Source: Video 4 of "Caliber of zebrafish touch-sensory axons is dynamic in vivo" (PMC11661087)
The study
The authors label the membranes of Rohon-Beard (RB) touch-sensing neurons in live, anaesthetised zebrafish embryos and use super-resolution microscopy to measure the caliber (diameter) of their peripheral axons in the skin, across places and over time.

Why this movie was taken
RB peripheral axons grow between two skin layers, the outer periderm and the underlying basal cells. The authors chose basal cells that looked rounded for mitosis and filmed them together with the axons touching them. Magenta: RB neuron membrane (Isl1[ss]:lexA, lexAop:mRuby-caax). Green: basal cell membrane lipid reporter (tp63:Gal4VP16; UAS:egfp-plcδ-ph); its expression is variegated, so not every basal cell is equally bright. Single two-colour panel, Airyscan, about 28°C, one frame every 5 min, 10 frames; printed clock runs from 30.33 to 31.08 hours post-fertilisation (hpf). Scale bar 5 µm according to the video caption.

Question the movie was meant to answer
Does the width or shape of an axon depend on what the skin cell beneath it is doing during division, compared with stretches on non-dividing neighbours?

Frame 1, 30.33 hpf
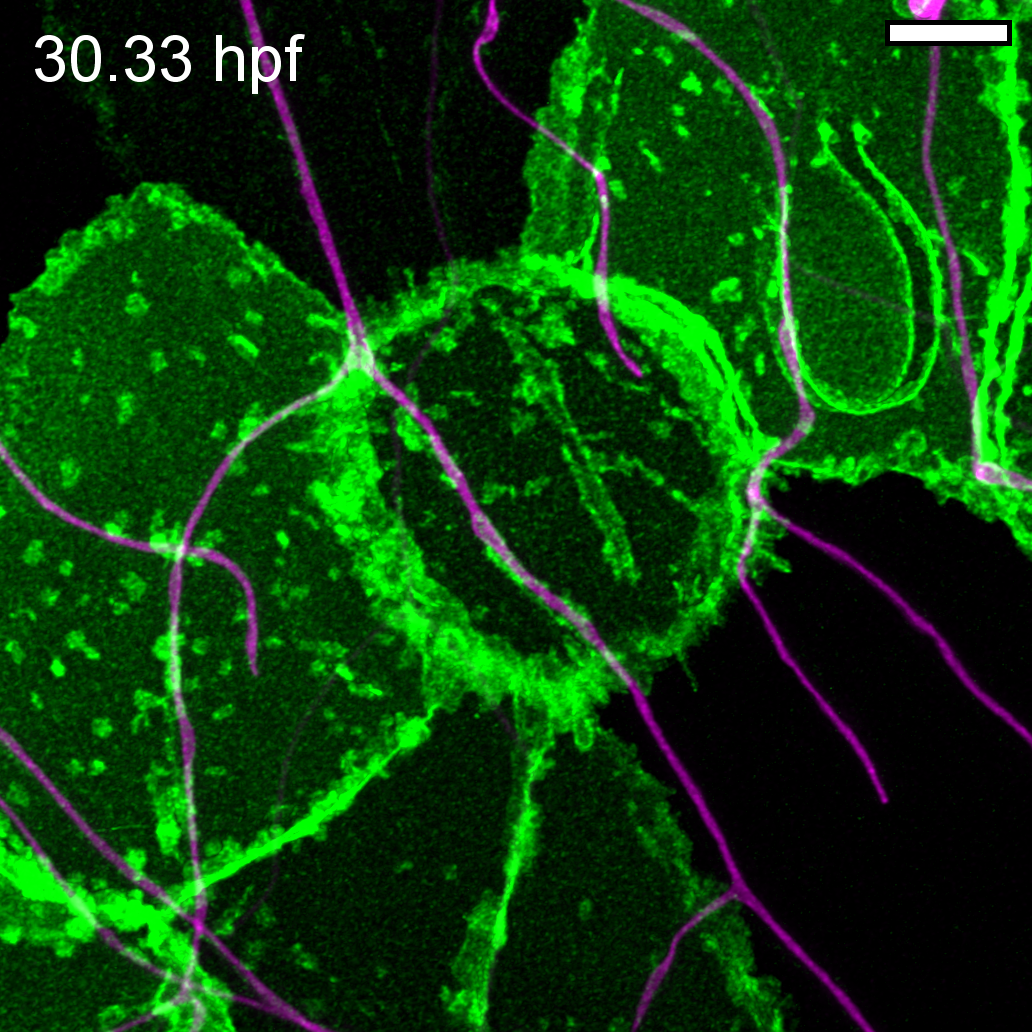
Rohon-Beard neurons spread touch-sensing axons between the periderm and the basal keratinocytes, so each axon lies on a mosaic of living cells that flatten, move and divide. In zebrafish skin, basal cells are also known to gather PI(4,5)P2, the lipid bound by the PLCδ-PH reporter, in linear membrane domains along axons (PMC6450671). A dividing cell rounds up by loosening its attachments and stiffening its cortex, then pinches in two. The experiment asks whether that local upheaval reshapes the overlying axon stretch while the same axon continues unchanged over resting neighbours.

The central basal cell, roughly 17 µm across, has rounded, probably for mitosis: the reporter piles up in a broad rim, as expected for steep side walls seen in projection, whereas its neighbours remain flat and polygonal. It has no cleavage furrow yet, and without a chromosome marker its exact stage is unknown. The straight membrane line inside it carries no labelled axon; it may be a fold or contact with an unlabelled axon.

One bright axon branches beside this cell, crosses its face and continues over reporter-negative territory, providing an internal comparison. It is uneven over the cell, about 0.4–0.5 µm wide with a swelling of about 0.8 µm midway, but about 0.4 µm beyond it. A second bright axon ends over the cell, and others skirt its border. A much dimmer axon, probably from another neuron, runs beneath the crossing axon's path along the left rim and forks there.

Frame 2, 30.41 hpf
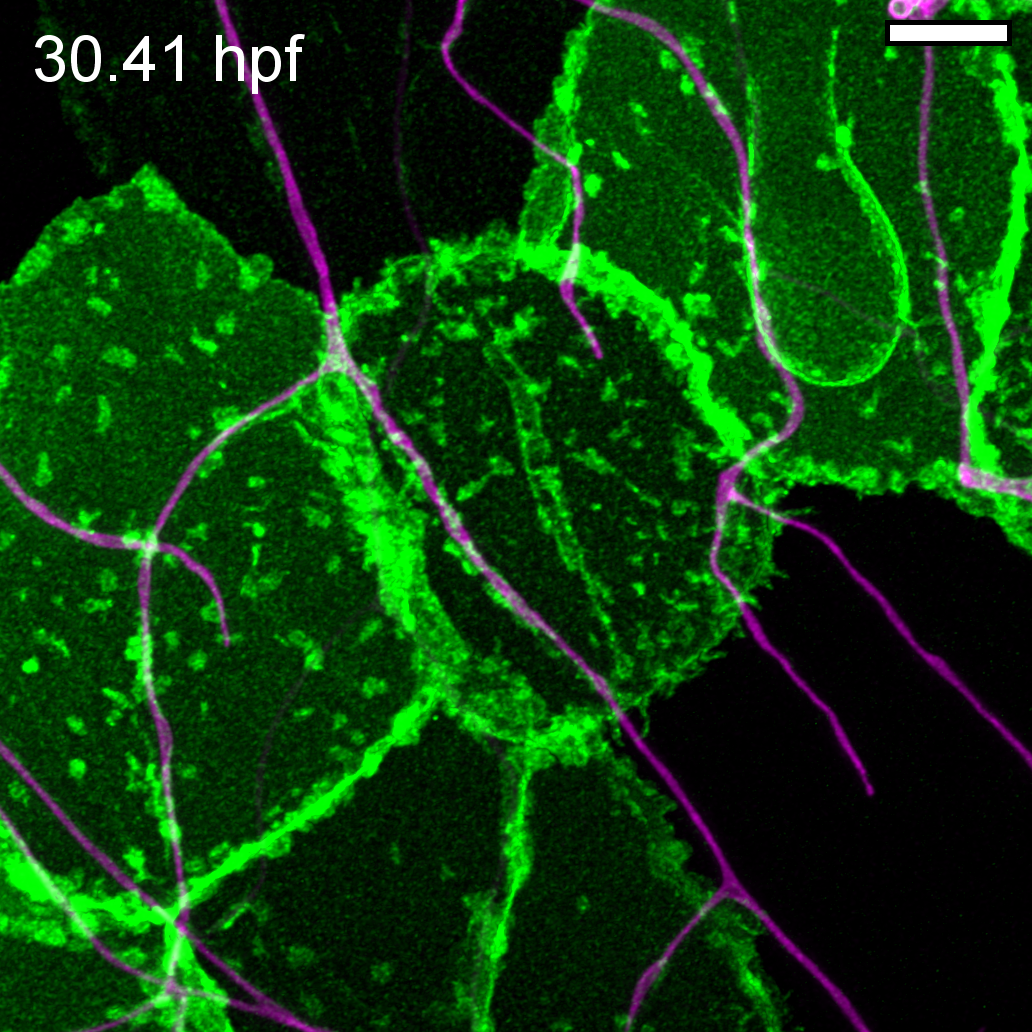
The rounded basal cell is now lengthening, probably as anaphase begins. In dividing cells generally, the spindle pushes the poles apart while cortical contraction gathers around the equator. Allowing for tissue drift, the cell stretches modestly, from about 20 to 22 µm, and narrows across. Its left flank straightens and moves inward, while its lower-right end spreads about 2 µm over the reporter-negative neighbour. Both flanks look flattened, but no clear furrow has formed, so attachment to shifting neighbours could also contribute.

The spreading margin now passes beyond an axon that had skirted it, so that axon gains a stretch overlying the dividing cell. The main crossing axon stays continuous, and its earlier swelling is less distinct, with mild unevenness spread along it. Reporter-rich patches of basal membrane persist beside it, suggesting that contact survives the shape change. The axon ending over the cell appears slightly shorter and kinked at the border, which could be retraction or simple displacement.

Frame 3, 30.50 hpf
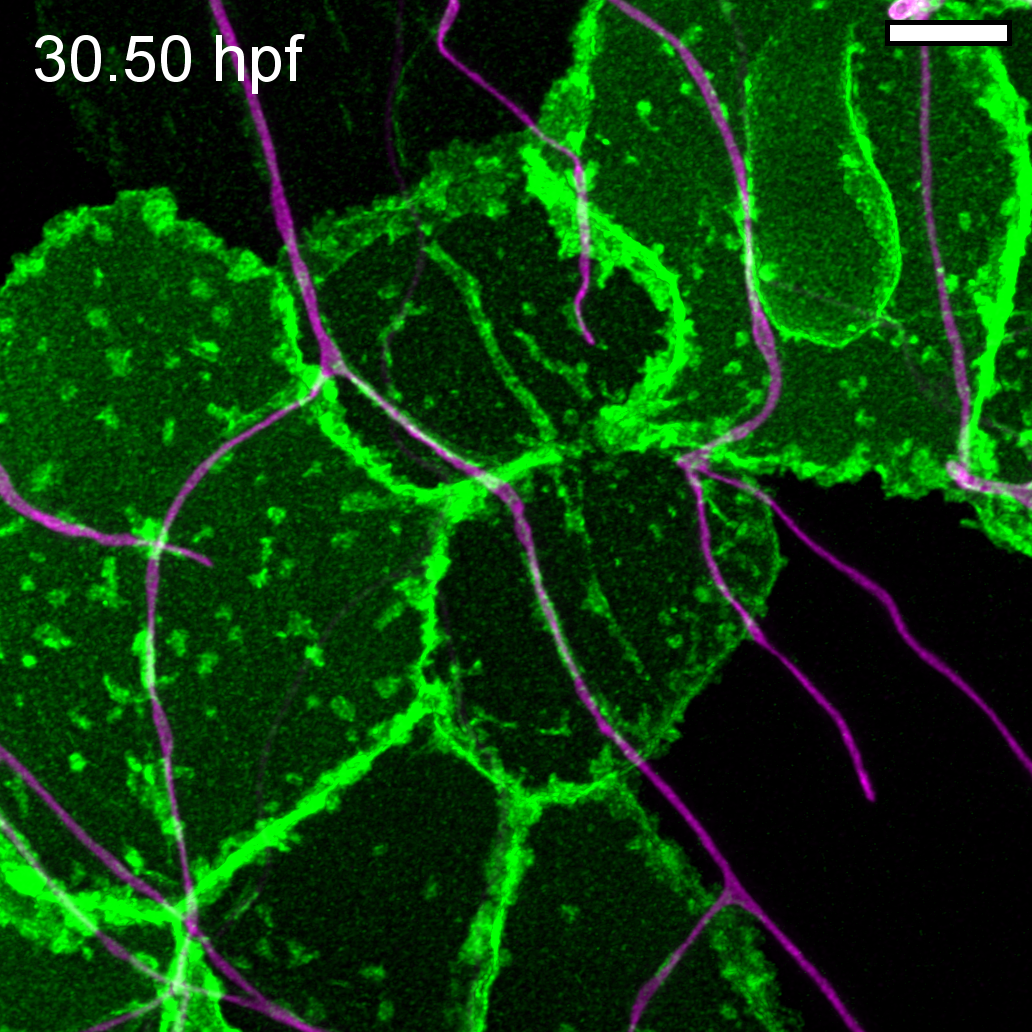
The basal cell is now in cytokinesis, confirming the mitosis suspected earlier. Its equatorial cortex has furrowed inward from both flanks within one 5-min interval, probably through an actomyosin ring, leaving a gap of about 2 µm between the reporter-rich furrow tips. Separation looks advanced but incomplete. PI(4,5)P2 is known to accumulate at cleavage furrows (PMC6726632), though folded membrane would also strengthen the reporter here. Neighbours fill the clefts, so the epithelium stays closed.

The furrow appears to drag the axons with it. The main crossing axon bends at the furrow, displaced about 2.5 µm inward while the branch points on either side barely move. The dim axon's fork on the same flank is drawn in by about 2.5 µm and its parent kinks; on the opposite flank, a branch point shifts inward by about 1.5–2 µm. A reporter-rich stripe stays under the bent crossing axon in both daughters, so its contact with the skin cell probably survives the pull.

The crossing axon also narrows over the daughters, from about 0.5 to 0.35–0.4 µm, while its stretch beyond the cell hardly changes. The earlier swelling, about 0.7 µm wide, persists and now sits at the bend. The axon's path lengthens only about 2%, too little for stretch alone to explain the thinning, though less blur from a flatter cell could contribute.

Over the non-dividing left neighbour, an axon tip withdraws by about 3.5 µm and straightens, while the short axon over the upper daughter hardly retracts.

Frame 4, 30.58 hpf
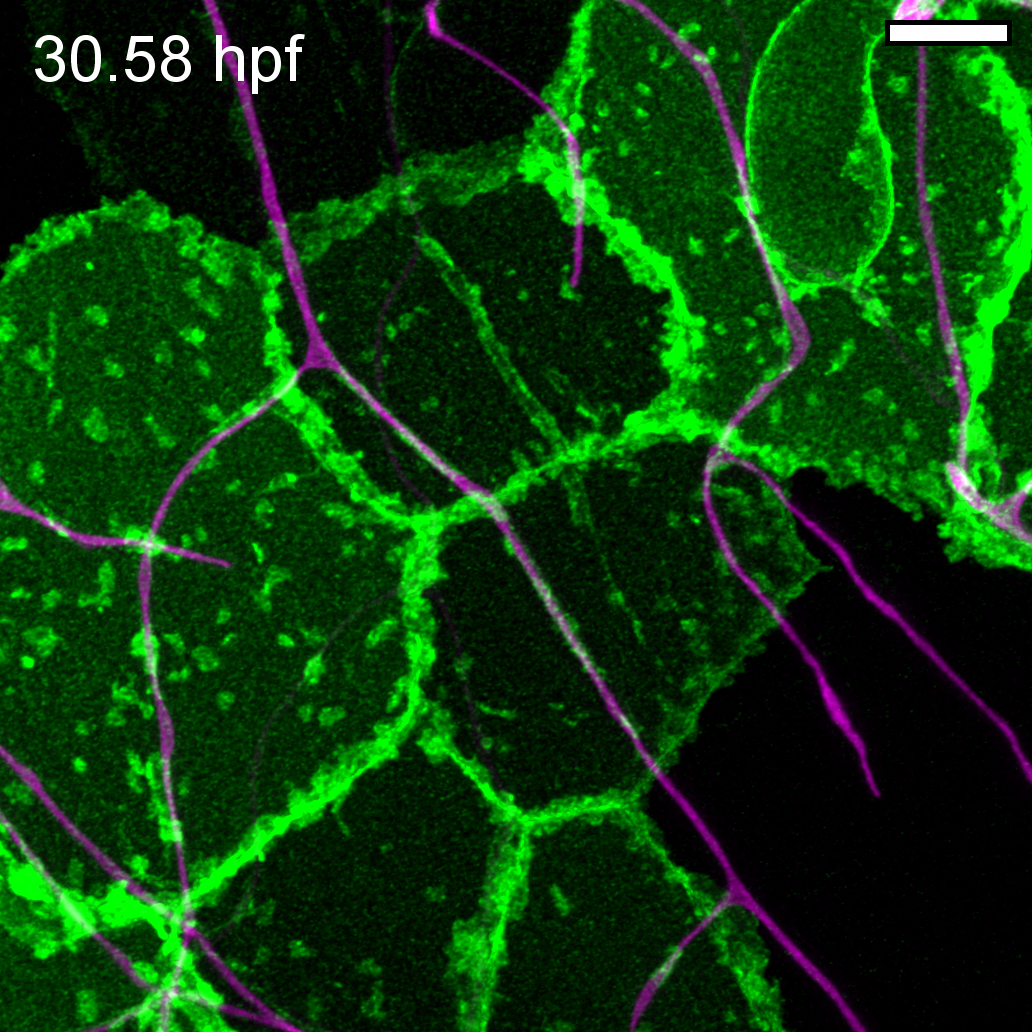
The two daughter cells have closed the visible gap between them and are now relaxing, probably as the contractile ring finishes and their cortices soften. Reporter-rich membrane forms a continuous border where the 2 µm gap was, though this cannot show whether abscission is complete. The border is lengthening as both cleft corners move outward, and the lower daughter spreads about 2 µm over its reporter-negative neighbour, as expected for cells re-flattening.

The axons rebound only in part. The crossing axon straightens over the lower daughter and keeps a shallow bend at the new border, while the opposite branch point moves back out by at least 1 µm. This supports elastic dragging. The dim axon's fork, however, remains drawn toward the division. The crossing axon remains continuous and about as thin over the upper daughter as before; its long-standing swelling, about 0.65 µm wide, lies at the border. The short axon straightens yet ends roughly 1.5 µm nearer the cell edge, so it has probably retracted.

Over the upper-right neighbour, a rounded, smooth-edged membrane lobe withdraws by about 3 µm, probably a lobe of another labelled cell.

The straight membrane line persists across both daughters, making contact with an unlabelled axon more plausible than the fold suggested earlier.

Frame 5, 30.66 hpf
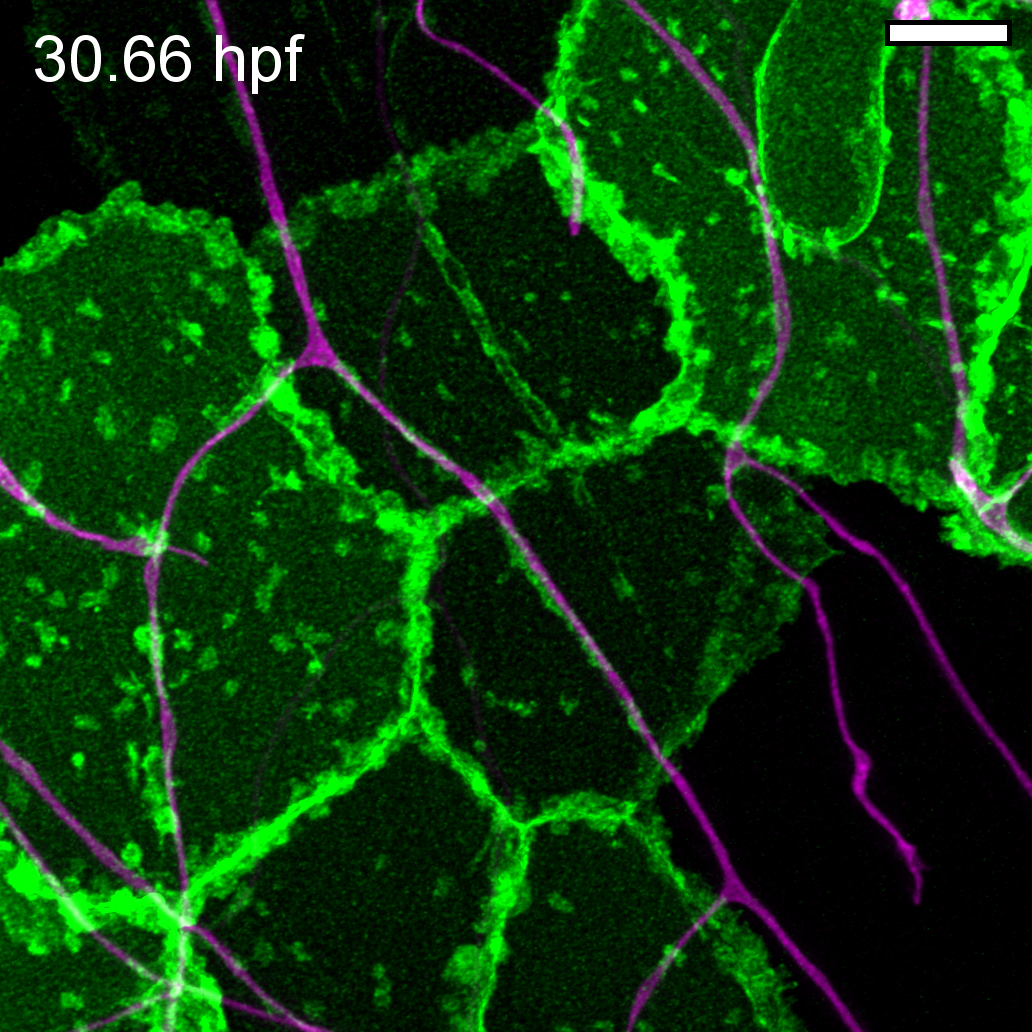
The two daughters are still settling, and the axons are approaching a resting layout. The new border barely lengthens, so the fast relaxation seems nearly over, although the lower daughter still creeps outward over its reporter-negative neighbour. The opposite branch point moves out by nearly another 1 µm. The sharp bend in its parent axon opens into a gentle curve; release of the furrow's pull could help, but this bend was already present before furrowing, beside the tip of the neighbouring lobe that has since withdrawn, so tension from elsewhere may contribute. The crossing axon looks smoother but keeps a shallow bow rather than its former course. Its swelling persists at the border, about 0.6 µm wide against 0.35–0.4 µm on either side.

Axon ends are meanwhile remodelling. The short axon withdraws about 2 µm to the upper daughter's edge, but a tip over the non-dividing left neighbour also shortens by about 1 µm, so division need not be the cause. One branch extends about 4–5 µm over reporter-negative territory, becoming kinked with a fine tip, as in active growth.

The straight membrane line has faded from the lower daughter but remains in the upper as two parallel edges. A contact groove losing its unlabelled axon, or a flattening fold, would both fit.

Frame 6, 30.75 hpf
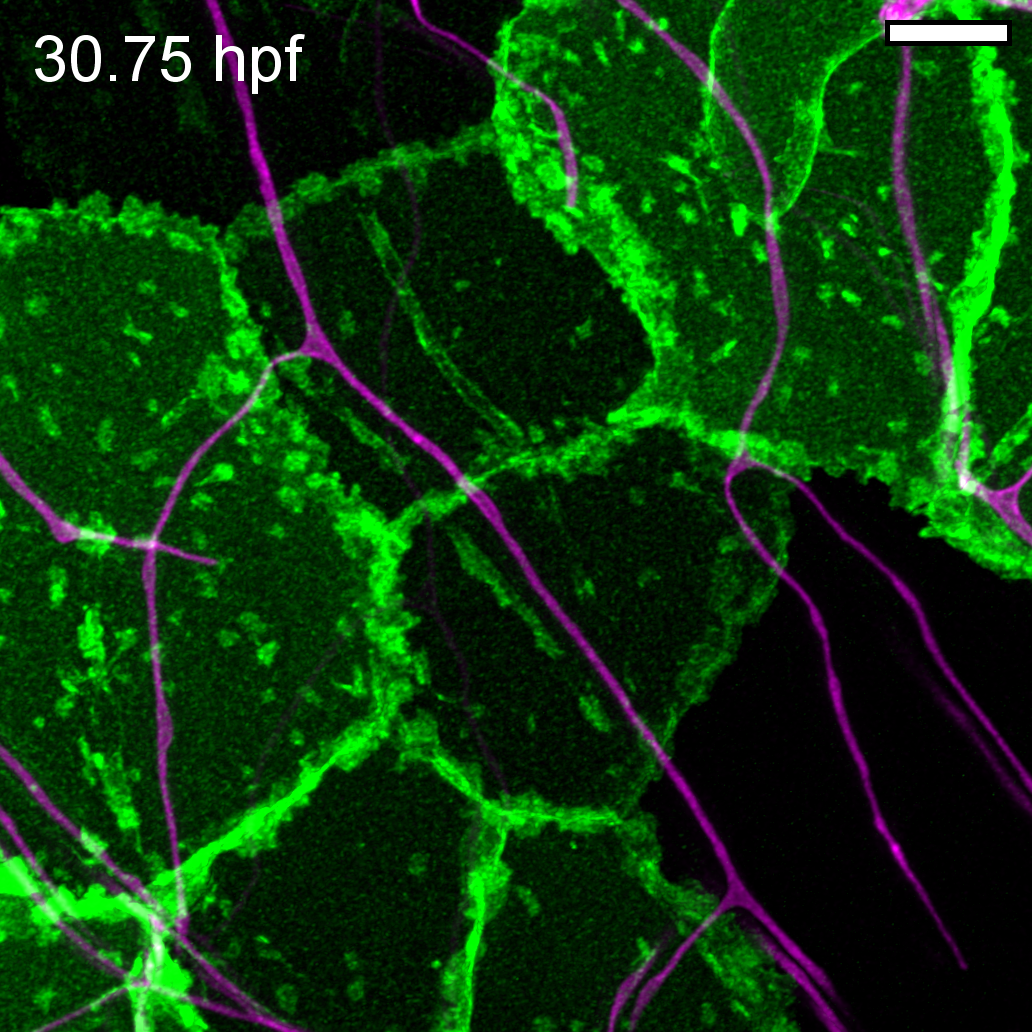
The dividing pair now looks settled, while the basal sheet seems to slip about 1–1.5 µm relative to the axons. Cell vertices shift together, daughters and non-dividing neighbours alike, but axon branch points barely move. This is not a division effect, and doubled axon outlines suggest the embryo moved during the z-stack, so true sliding is uncertain.

The offset is informative. In both daughters, reporter-rich stripes now run parallel to the crossing axon but 1.2–1.4 µm beside it; in the left neighbour, patches that had abutted an axon also lie apart from it. These are probably PI(4,5)P2-rich membrane at axon contacts, unmasked by the shift. The same stripes lay directly under this axon during furrowing and since, so the contacts were probably retained through division rather than rebuilt.

The crossing axon stays continuous and nearly straight, its swelling still at the new border. The lower daughter stops spreading and its pointed corner rounds off. Over reporter-negative territory, the growing branch advances about 3 µm and straightens, while the short axon withdraws just under 1 µm more.

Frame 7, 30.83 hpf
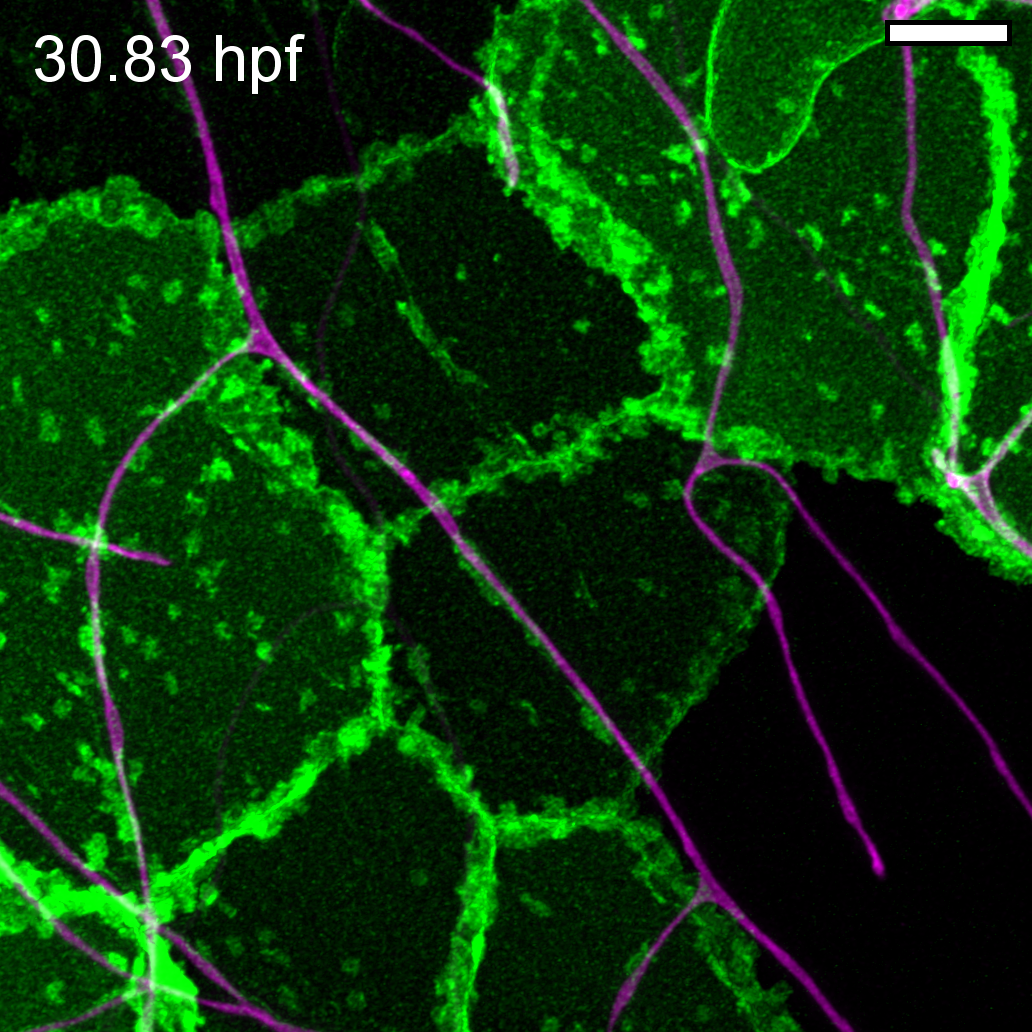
The axons now lie back on their contact tracks, so the skin cells probably never slid beneath them. Branch points shift together by about 1–2.5 µm while the daughters' borders hold nearly still. The reporter stripes that ran beside the crossing axon, and patches in the left neighbour, now line up with axons again. The slip noted at 30.75 hpf was therefore most likely movement between the two colour captures. The realignment strengthens the view that these stripes mark PI(4,5)P2-rich contact membrane, present in both daughters after division.

Both daughters keep their settled shapes, and the crossing axon stays continuous and nearly straight, with its swelling persisting at the new border.

The largest real change is away from the division: the branch that had been growing over reporter-negative territory withdraws about 4 µm, leaving a blunter tip. The short axon's retraction slows to about 0.5 µm. The unexplained membrane line in the upper daughter shortens and fragments, probably disassembling.

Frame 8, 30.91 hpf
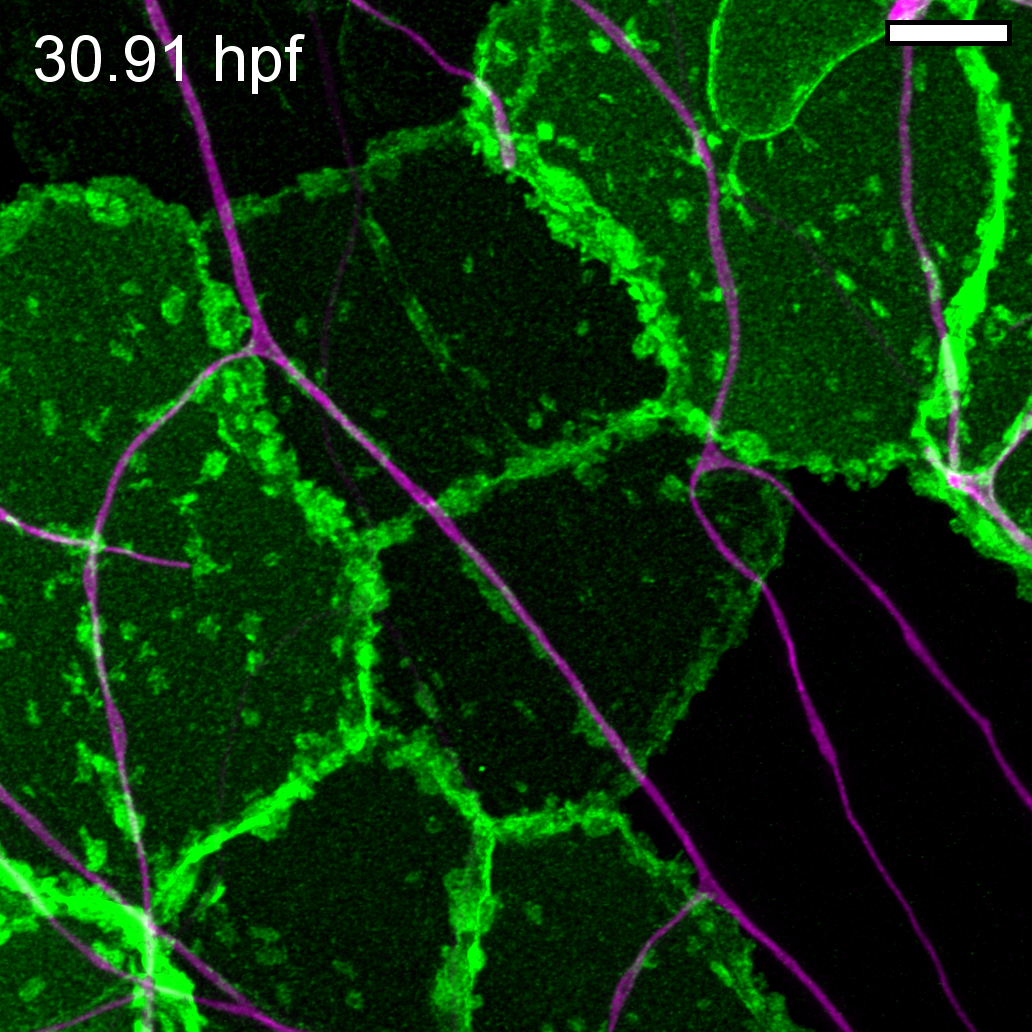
Axon exploration is now the main activity, and the fastest of it is away from the division. The branch over reporter-negative territory reverses its recent withdrawal and extends beyond the field, gaining at least 7–8 µm in 5 min. Its new distal stretch is thin, with a mild swelling farther back, probably membrane and cytoplasm redistributing during growth. The earlier retraction was therefore a temporary reversal. Over the non-dividing left neighbour, another tip regains about 1 µm, while the short axon shortens slightly at the upper daughter's edge.

The daughters change little: the left end of their shared border moves outward by less than 1 µm, perhaps residual relaxation. The crossing axon stays straight and continuous, its swelling at the border now lower and longer.

In the upper-right neighbour, reporter patches follow a dimly labelled axon, as expected for contact membrane. The fading line in the upper daughter has no such signal above background, so if it follows an axon, that neuron is unlabelled. In zebrafish skin, axons are needed to maintain such membrane sheaths (PMC6450671), so loss of contact could explain its fading, though a fold remains possible.

